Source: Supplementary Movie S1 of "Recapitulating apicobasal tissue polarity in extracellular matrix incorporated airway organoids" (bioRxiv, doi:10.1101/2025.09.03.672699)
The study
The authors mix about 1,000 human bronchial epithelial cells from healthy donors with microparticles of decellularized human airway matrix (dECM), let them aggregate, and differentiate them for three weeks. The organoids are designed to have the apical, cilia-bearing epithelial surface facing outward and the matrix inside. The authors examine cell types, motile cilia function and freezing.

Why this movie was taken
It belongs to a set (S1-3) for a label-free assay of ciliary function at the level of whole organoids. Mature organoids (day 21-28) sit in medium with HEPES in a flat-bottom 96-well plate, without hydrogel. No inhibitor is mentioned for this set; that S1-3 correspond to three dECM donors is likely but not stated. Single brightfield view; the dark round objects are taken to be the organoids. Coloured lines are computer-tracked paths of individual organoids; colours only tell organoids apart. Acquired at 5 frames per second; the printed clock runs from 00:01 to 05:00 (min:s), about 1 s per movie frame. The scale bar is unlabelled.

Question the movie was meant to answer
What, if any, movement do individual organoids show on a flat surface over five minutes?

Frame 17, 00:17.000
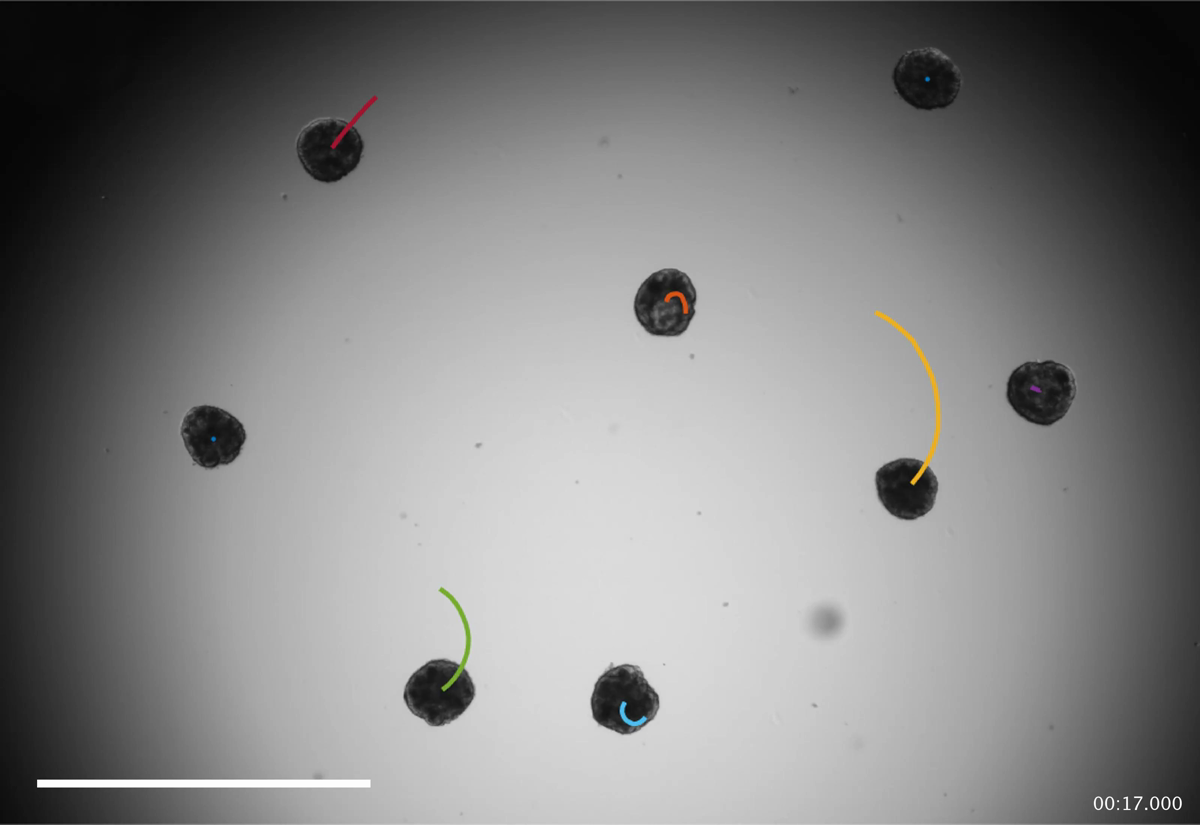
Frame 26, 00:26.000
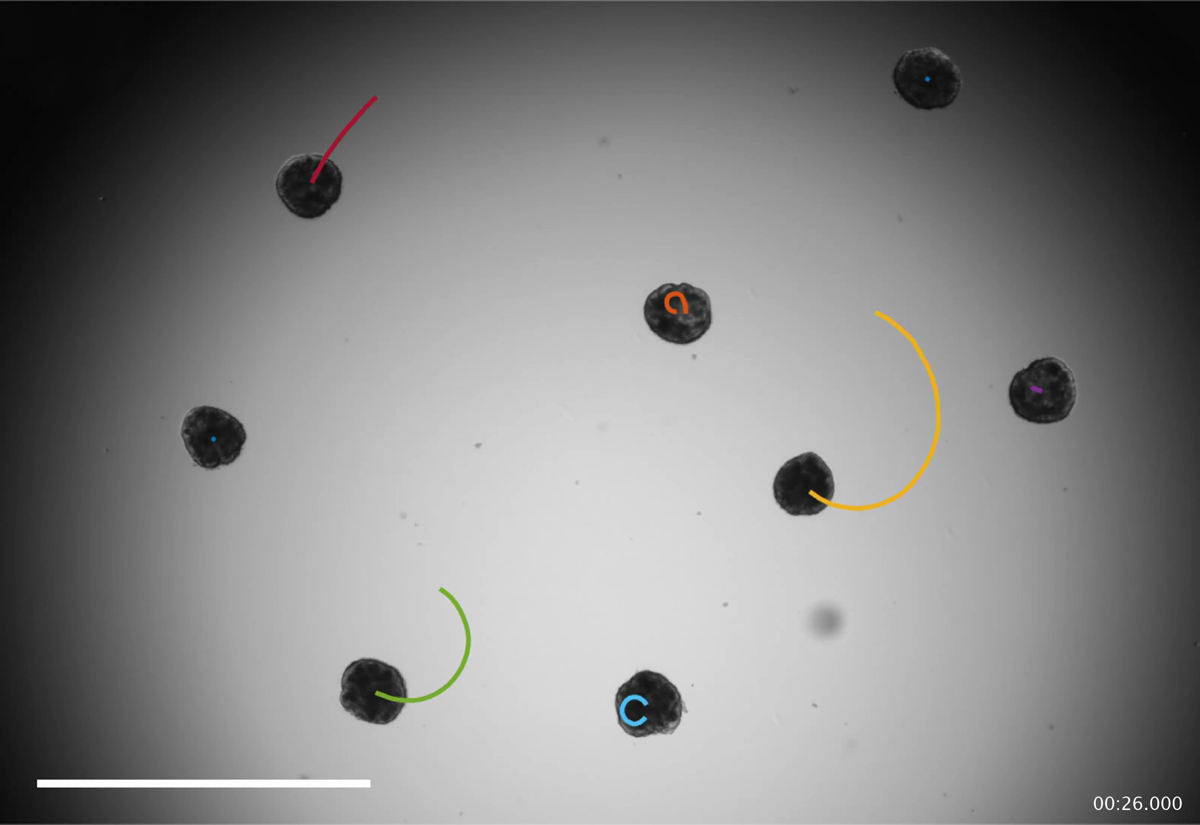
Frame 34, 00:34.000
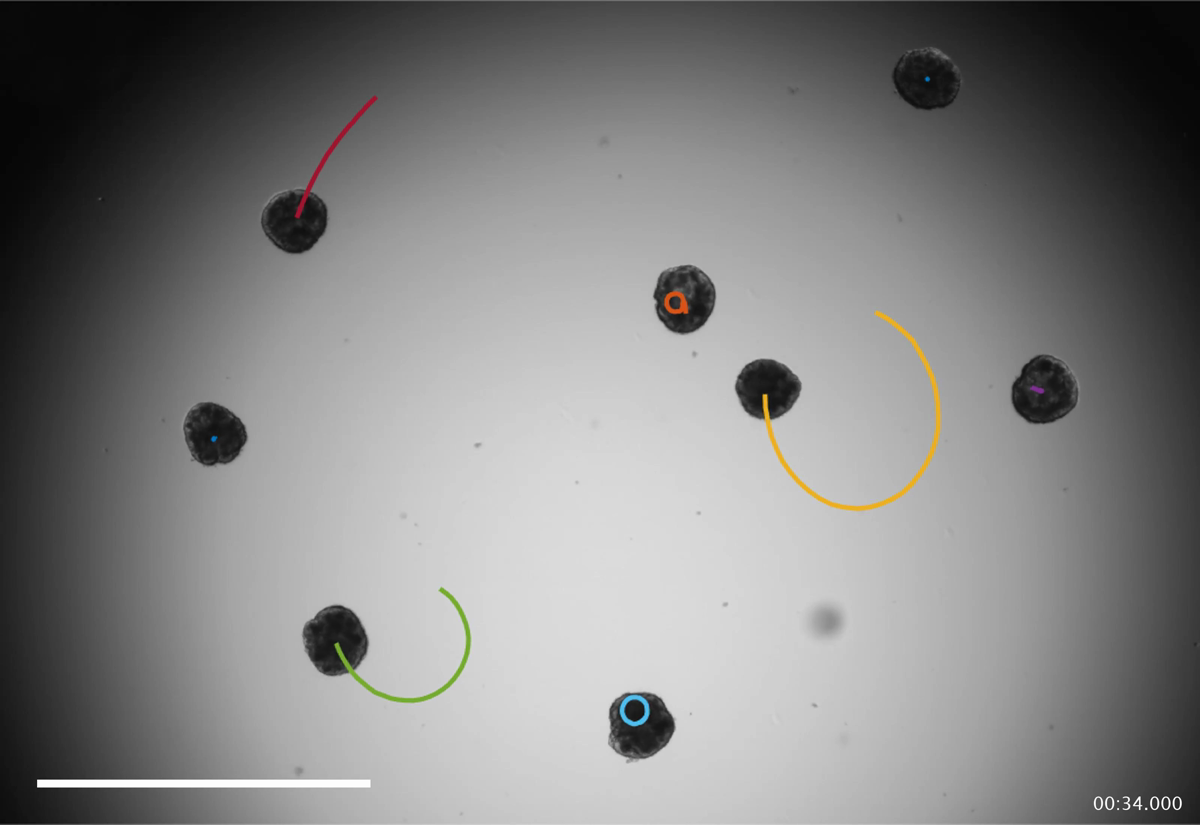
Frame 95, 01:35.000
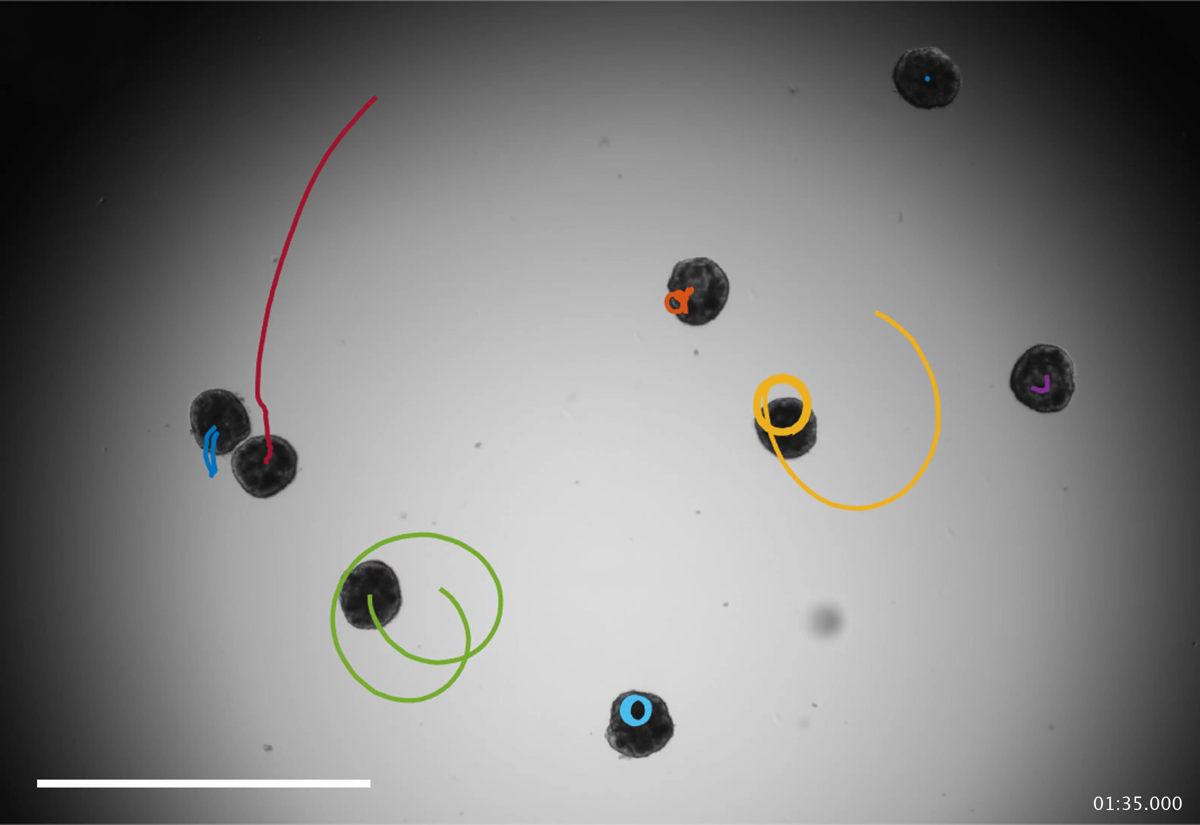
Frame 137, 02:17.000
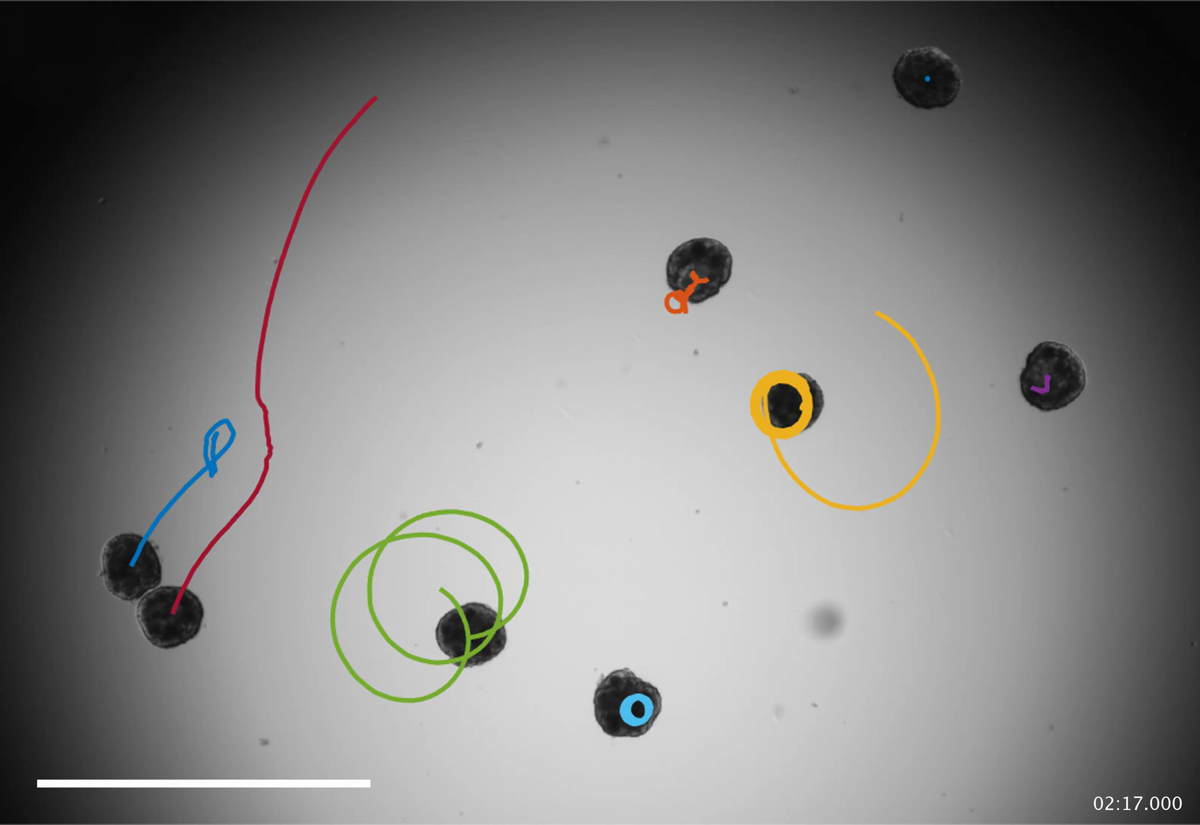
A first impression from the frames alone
Wide arc switches abruptly to a fixed tight ring, then the organoid stalls with a slight recoil. Seen: within about two seconds a steady wide clockwise arc becomes a clockwise ring of about 17 s period whose centre stays put. After several circuits the organoid slows and stops at one side of the ring, and notes record a small backward turn. It never restarts. Inference: a mucus strand or sticky floor spot could turn thrust into pivoting and later hold the body, and an elastic strand would explain the recoil. A tilt presenting another ciliated patch to the floor could explain the switch but less easily the stop and recoil. If so, a motility score can fall to zero without loss of beating.

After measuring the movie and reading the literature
A swimming airway organoid is caught, pivots, stops
One lab-grown ball of airway cells, gliding on its cilia, is suddenly held at an off-centre point, turns about that fixed point for about five turns, then stops with a small spring-back; it looks snagged, but neither the snag nor the cilia could be seen.

What cannot be tested here comes first: cilia were not imaged, no mucus was labelled, and no strand is visible, so the cause of this event is inferred.

The event itself is there. The fastest organoid glides along a wide arc at about 13 px/s, roughly 19 um/s if the bar is 500 um. At frame 34 one point of its body, about 34 um off-centre, stops within about a second. The organoid then turns about that point for about five turns. The ring's centre moves by no more than half a pixel, and the body rotates at the rate at which it goes round. A freely circling neighbour shifts its circle by 30-46 px per turn. Between frames 122 and 131 it slows and stops, turns back by about 9 degrees, rests, and creeps forward by about 13 degrees.

Attachment at one point is the best reading. The outline and texture are as alike across the switch as within the arc, so a large roll onto another face is unlikely; a small tilt is not excluded. Three results limit this. A second organoid in the movie keeps a tight, slowly drifting ring with no capture seen, so a small ring alone is not proof. A simple pinning model gives the right direction but undershoots both turning and speed. And no speck lay at the pivot.

The full sequence occurs in 1 of the 24 organoids in S1-S3. Parts of it occur in S2. One organoid glides in, is held over about 12 s rather than one, and pivots on a point fixed to 0.2-2.6 px over frames 145-229, without stopping. Another pivots from near rest and slows, with no back-turn. A third hitches near a floor speck and, a lap later, stops about 20 px from there. S3 showed none in the tracked stretches, though half its tracks end early. Other movies were only sampled.

The paper averages velocity over the video and does not describe such events in the passages read or in Figs 5 and 6. The nearest paper opened, on Anthrobots, reports movement classes and collision-related changes; what is left as new is the off-centre pivot with arrest and back-turn. Recoil on elastic mucus strands is known in pig airways, from an abstract only.

If thrust does persist, one low motility score here reflects snagging rather than failing cilia. That is a caution from one full case, to be settled by imaging cilia after the stop and by mucolytic or non-stick plates.

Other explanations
1. Tilt presenting another ciliated patch (about 12%). For: travel direction in the body frame changes by about 38 deg; the cyan organoid shows that a tight ring can occur with no capture seen. Against: same outline and texture through the switch; stop and back-turn unexplained. A small tilt is not excluded.
2. Change in ciliary beating or coordination (about 6%). Could change turning and stop motion; does not predict a body point held still or a back-turn. Partial or full loss of beating after frame 130 is untested; the slow creep argues only weakly against full loss.
3. Flow from a neighbour (<5%): no contact at the switch, and the centre stays fixed for about 90 s.
4. Tracking or overlay artefact (<2%) for arc, ring and stop: two independent measures agree. The back-turn is less secure because the ring hides much of the body; a single-frame -22 deg step in a check was an artefact.
5. What stopped it: a second attachment or a strand drawn taut. Steady speed for five turns, then a fall in about 7-9 s, argues against gradual winding; undecided.

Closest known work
Nearest opened: PMC10811512 (Anthrobots, passages by word search). Same: cilia-driven human bronchial spheroids with circular, linear and mixed movement; circular-linear changes very rare (0.2-0.3%), and change into the mixed class mostly from collisions or via mixed-type bots. Left as new: an off-centre body-fixed pivot, with arrest and back-turn, in the passages returned.
PMC12467051 (AggreBots, passages by word search): motility patterns and morphology; interaction with mucus-like surroundings is named as future interest. No tethering or stop in the passages returned.
Abstracts only, not opened: PMC9060506 (elastic mucus strands make disks recoil in CF pig airways; same recoil idea, but passive disks in animals); PMC6336149 (circle swimmers among obstacles; a model of obstacles, not attachment); PMC13507971 (protocol for this same organoid; adhesion unchecked).
The authors' earlier rotating-organoid paper was searched for and not found among the results, so not checked.

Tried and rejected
- First thresholded centroid failed once the thick ring hid the body; replaced.
- Recoil sizes from checks contained overlay-edge matches; only a check is used.
- Floor speck at the S1 pivot: none above noise, while specks elsewhere show clearly.
- Large tilt: not supported by appearance.
- Cyan S1 organoid as another capture: rejected, since no capture is seen and its centre drifts; it is kept as a counter-example.
- Third S2 organoid as a pivot: rejected. It hitches near (947, 681) and stops near (965, 689), about 20 px apart, beside a speck near (956, 679), so 'same spot' holds only to about 30 um.
- Spikes near frame 190 for two S1 organoids are exits from the field.
- Earlier draft withdrawn: 'S2 shows the same event twice' and 'S3 tracked in full' were too strong.

